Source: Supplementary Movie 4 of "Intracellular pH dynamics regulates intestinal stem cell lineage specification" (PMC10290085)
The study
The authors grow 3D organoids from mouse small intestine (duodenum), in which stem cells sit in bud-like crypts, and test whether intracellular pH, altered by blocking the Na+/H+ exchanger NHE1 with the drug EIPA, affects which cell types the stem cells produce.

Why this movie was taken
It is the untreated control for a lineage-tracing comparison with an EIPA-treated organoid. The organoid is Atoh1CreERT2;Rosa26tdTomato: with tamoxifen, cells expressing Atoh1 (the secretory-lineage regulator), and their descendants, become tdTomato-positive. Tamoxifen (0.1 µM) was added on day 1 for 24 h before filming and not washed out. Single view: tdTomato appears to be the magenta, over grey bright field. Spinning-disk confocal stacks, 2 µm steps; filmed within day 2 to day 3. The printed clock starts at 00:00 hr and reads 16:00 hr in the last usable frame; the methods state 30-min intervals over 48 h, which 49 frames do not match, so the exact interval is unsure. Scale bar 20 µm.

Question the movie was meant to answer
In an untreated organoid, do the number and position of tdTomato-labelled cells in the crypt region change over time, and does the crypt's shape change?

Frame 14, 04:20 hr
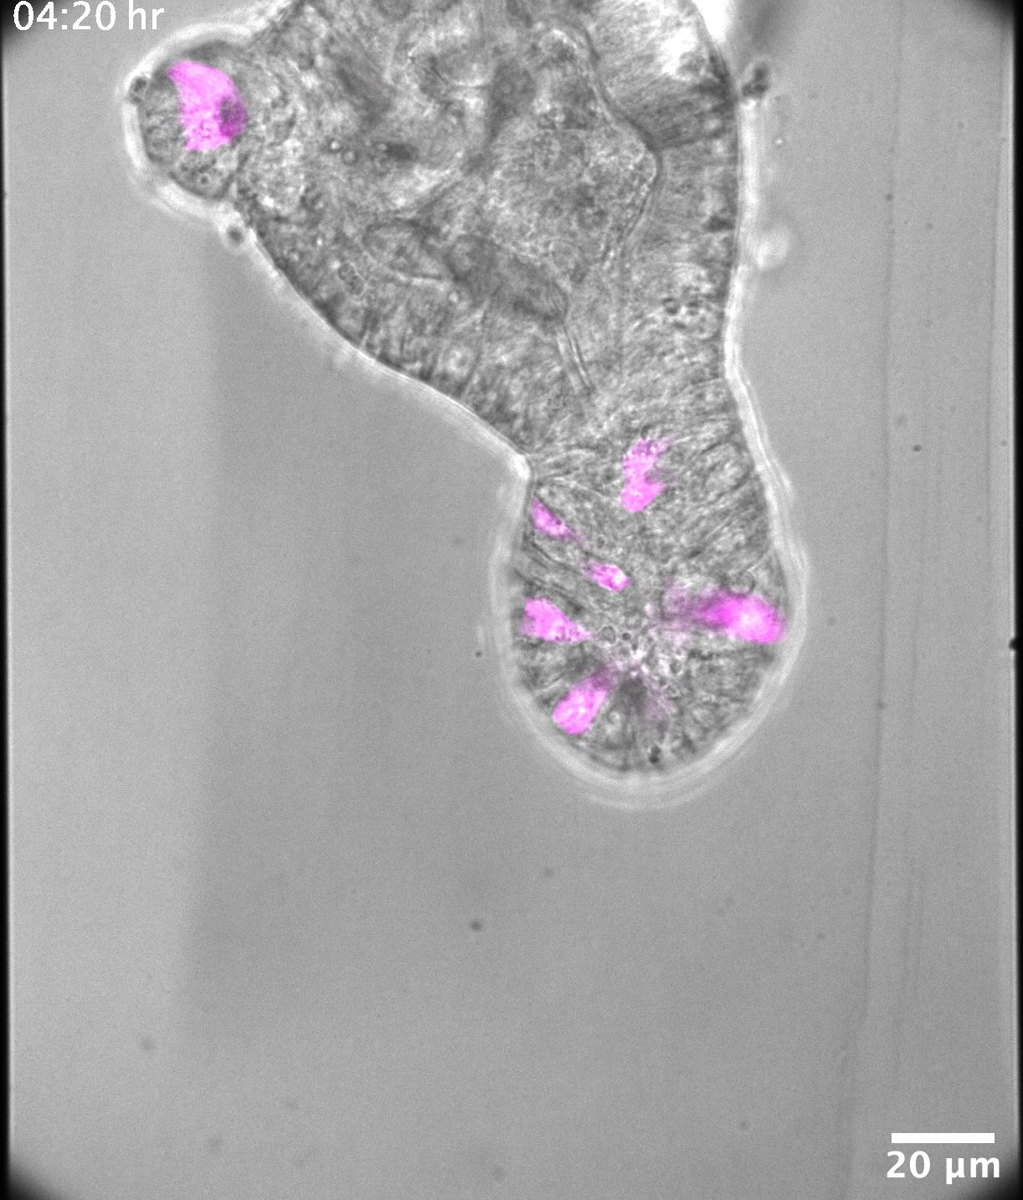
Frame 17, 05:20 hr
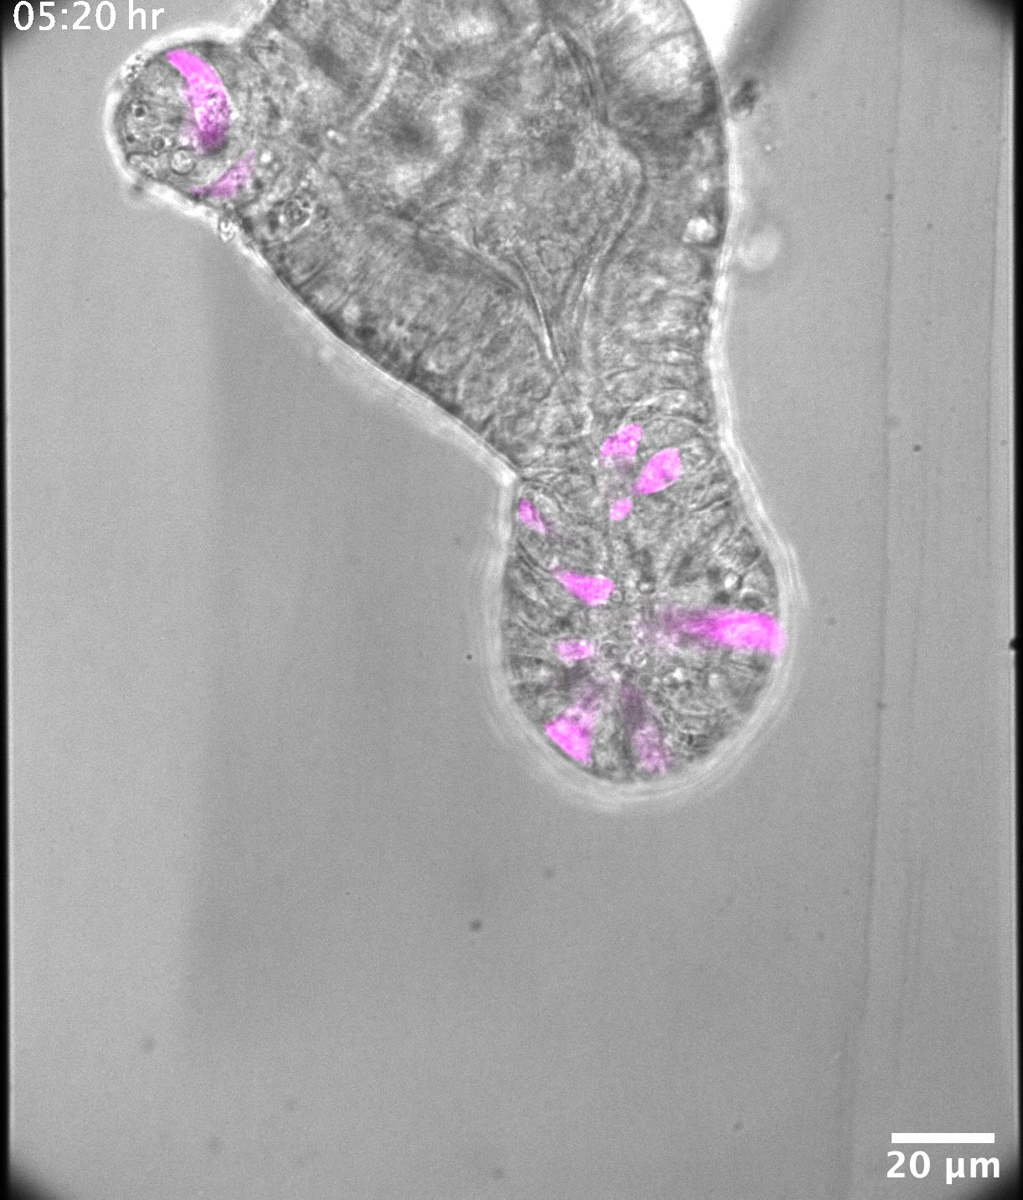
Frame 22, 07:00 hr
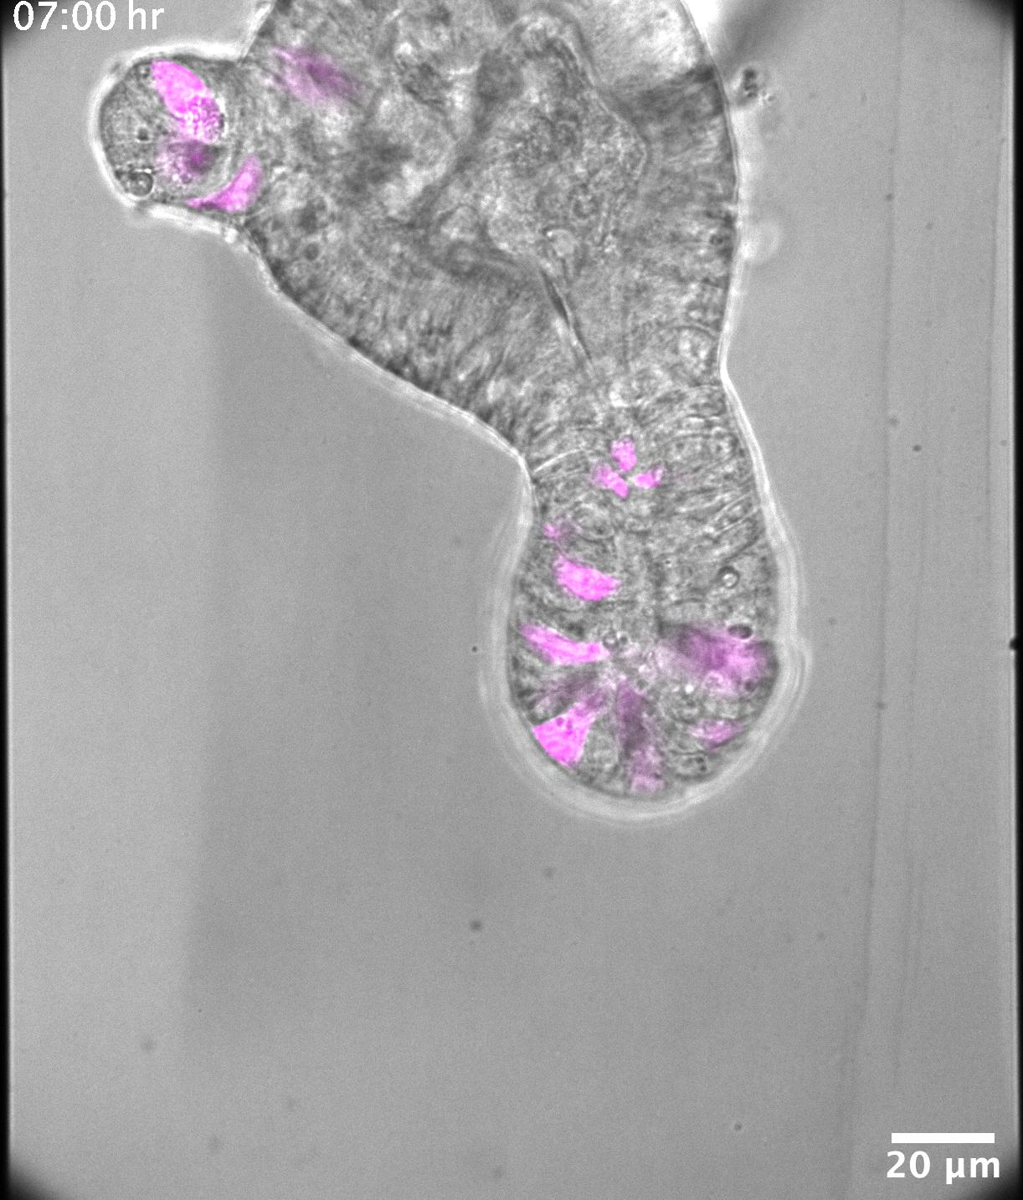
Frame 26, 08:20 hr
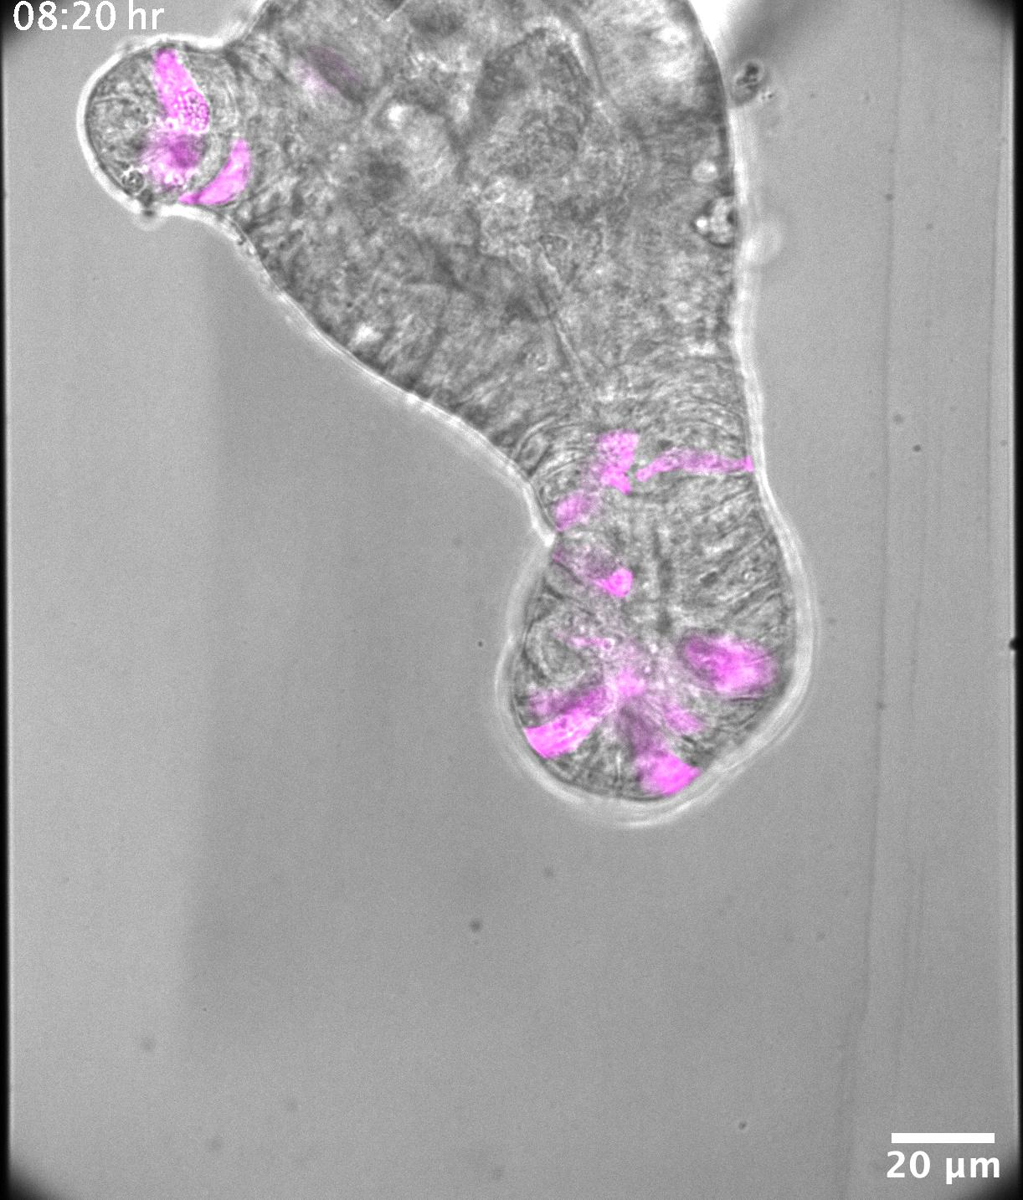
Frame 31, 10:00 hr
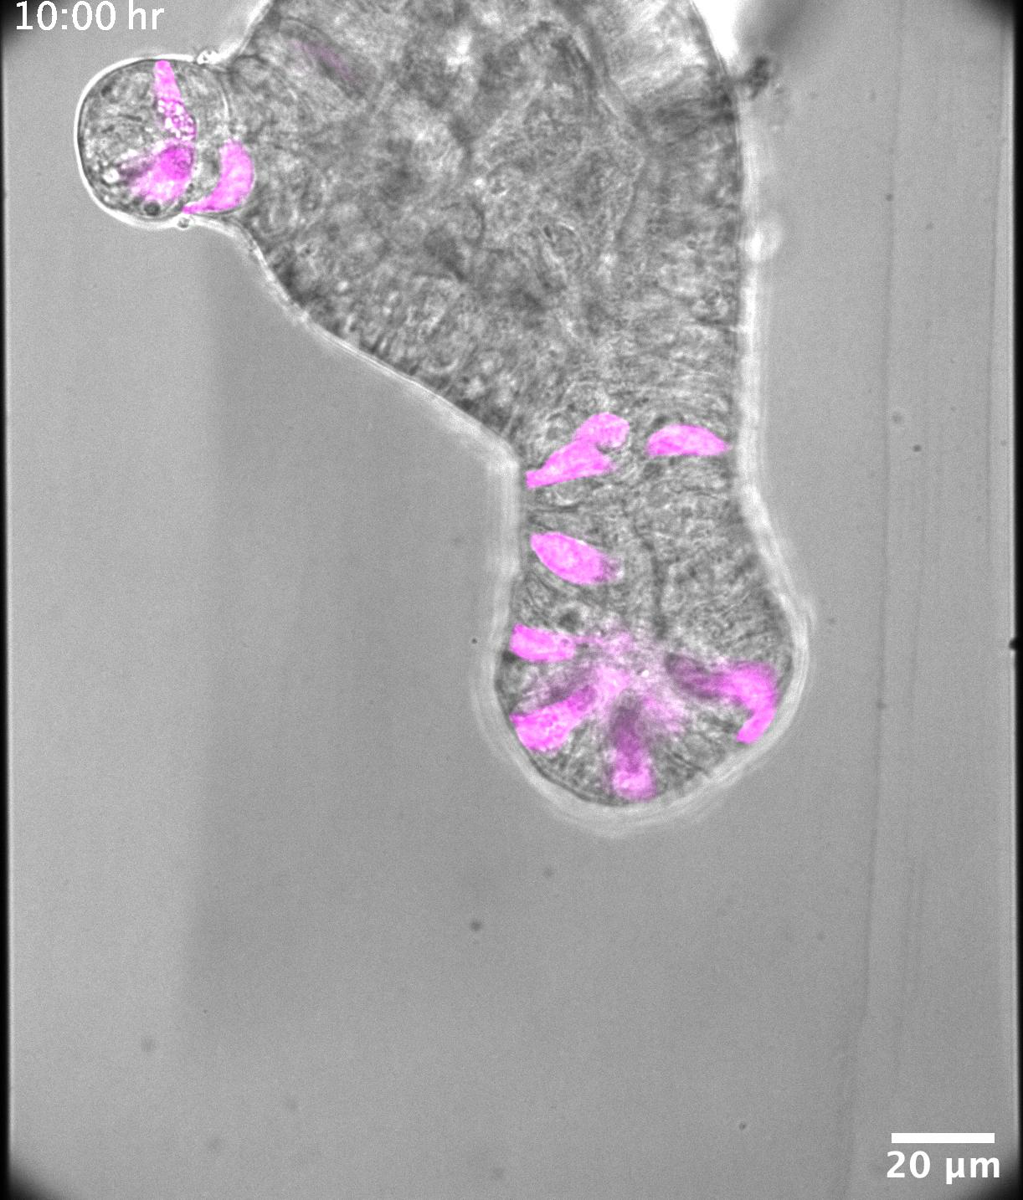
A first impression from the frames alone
A labelled neck cell probably divides, and its presumed daughters end on opposite sides of the lumen. Seen: notes record a smooth round labelled cell at 04:40. At 05:00 it is two touching lobes (frame 16), and at 05:20 separate smaller profiles (frame 17). Columnar profiles follow, and by 10:00 one reaches the left basal surface and another lies across the lumen on the right. Known: organoid cells round up near the lumen, divide and reinsert, and about 30% of sisters separate (PMC5702049); Atoh1-expressing progenitors can proliferate (PMC6138952). Inference: an Atoh1-traced cell amplified itself before maturing. Weak point: a third labelled cell touches the pair throughout, so the final left cell may be that neighbour.

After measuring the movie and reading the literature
A labelled secretory-lineage gut cell divides; daughters separate
In one mouse gut organoid, one cell marked as secretory-lineage rounds up near the crypt's central channel and very probably splits in two, and the daughters probably end up on opposite crypt walls; division and separation of cells with this kind of label have been filmed before.

What cannot be tested comes first: no DNA marker, original z-stack, multicolour label or cell-type marker is available, and this is one event in one untreated movie. The account below is a reading of shapes in a single displayed plane.

In intestinal epithelium a columnar cell about to divide rounds up at the lumen, splits there, and its daughters stretch back to the basal surface, often with neighbours between them. Does one Atoh1-traced cell here do so, and where do its daughters go?

The observation holds. The neck group, elongated or C-shaped until frame 14, shows at 04:40 a smooth disc 13 µm across with a distinct granular neighbour above it. At 05:00 the disc is a dumbbell of nearly equal area (133, then 140 µm2) and signal (+1%), the neighbour still separate. At 05:20 there are three profiles. Conserved area and a countable neighbour argue against chance overlap. The summed area of the two products dips to 68 µm2 at 05:20 before returning to 125, probably a focus effect, which counts slightly against. I put division at 0.9.

The right-hand daughter is columnar by 05:40 and can be followed to the end. The left-hand one is less sure. It is resolved from the neighbour in 7 of 10 frames from 22 to 31, but poorly in 25, 28 and 31, and frame 31 is when a process reaches the left wall. Position, the neighbour's right-pointing tail and its later fate as a round profile at the lumen favour the daughter; a fourth out-of-focus labelled cell near the left wall is a further rival. Sisters on opposite sides: 0.65. Their centres are 11.7 µm apart at frame 18 and 27.5 µm at frame 36.

A detector that finds this event gave no disc-dumbbell-pair sequence among the strongest hits in the EIPA movie, 0 of 1, but label is crowded there and this is weak.

The source paper shows this organoid in Fig. 5f at start and end, plots counts in 5g and Supplementary Fig. 7c, and writes of "clone expansion"; a referee asked that proliferation be shown if meant. I found no tracked division. One event cannot say how much of the rise comes from division rather than new labelling, as tamoxifen was not washed out.

The biology is known. McKinley and colleagues filmed Atoh1-CreER; RFP organoid cells dividing, daughters separating in 31 of 50 divisions with a V-shaped apical contact. TypeTracker shows secretory commitment before terminal division. Only the across-the-lumen geometry is left, and it may be a V seen in section. I score it low.

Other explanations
1. Two pre-existing labelled cells overlapping at 05:00. For: one plane, focus shifts, one disc frame, area dip in frame 17. Against: frame 15 is a single smooth convex disc, the lobes hold the same area and signal, and nothing labelled lies on the right in frames 4-14 beyond a thin tail/spot. About 0.09. The decisive test, the z-stack, is not available.
2. Rounding or z movement without division. Against: two separate cells persist to the end. About 0.01.
3. Real division, final left cell is the upper neighbour. For: boundary poor in 25, 28 and 31. Against: order, tail direction, later fate. About 0.13.
4. Real division, left cell is or includes the fourth left-wall labelled cell (centroids 562,518 in frame 25; 572,510 in 26; 588,494 in 27), which is lost as a separate object by frame 30. It may instead be the daughter's own out-of-plane base. About 0.13.
5. Compression, drift or repeated frames. Against: a check and the size of the change. Under 0.01.

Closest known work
Nearest: PMC6023609 (opened), McKinley 2018. Time-lapse of Atoh1-CreER; R26-RFP mouse intestinal organoids shows labelled secretory cells dividing, daughters separating in 31/50 divisions and mixing with unlabelled cells; separated daughters keep a small apical contact in a V shape (9/16 pairs in 3D); mitosis is apical and daughters re-extend basally. Same: lineage label, tissue, rounding, splitting, separation, V shape (frames 18-29 here). Left as new: at most sisters on opposite walls, not described in the passages read.
PMC5702049 (opened): H2B-GFP organoids; mitosis about 60 min; about 30% of sisters separate (12.9 against 6.0 µm). Not Atoh1-labelled.
PMC10438469 (opened): secretory cells commit before terminal division; 97% of sister pairs share type; sister Paneth and immature mucus cells separate faster than non-sisters.
PMC6138952 (opened): Atoh1+ cells give multilineage clones, BrdU+ goblet cells; not live imaging.
PMC12324399 (search listing only): basal contact changes and daughter reinsertion in organoids.

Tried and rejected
Two round-cell searches failed to flag the known frame-15 cell and were discarded. A third, by inscribed disc and empty surround, finds it and was used; its loose hits are numerous, so it is a filter for viewing, not a count of divisions. Automatic three-cell tracking fragmented after frame 22, so identity rests on enlarged panels and valley measurements. My earlier statement that the boundary was sharp in frame 28 was wrong by measurement (ratio 0.86) and is withdrawn. Bright field shows no resolvable metaphase plate. Small bud checked by eye on 16 frames: no clean division recognised.

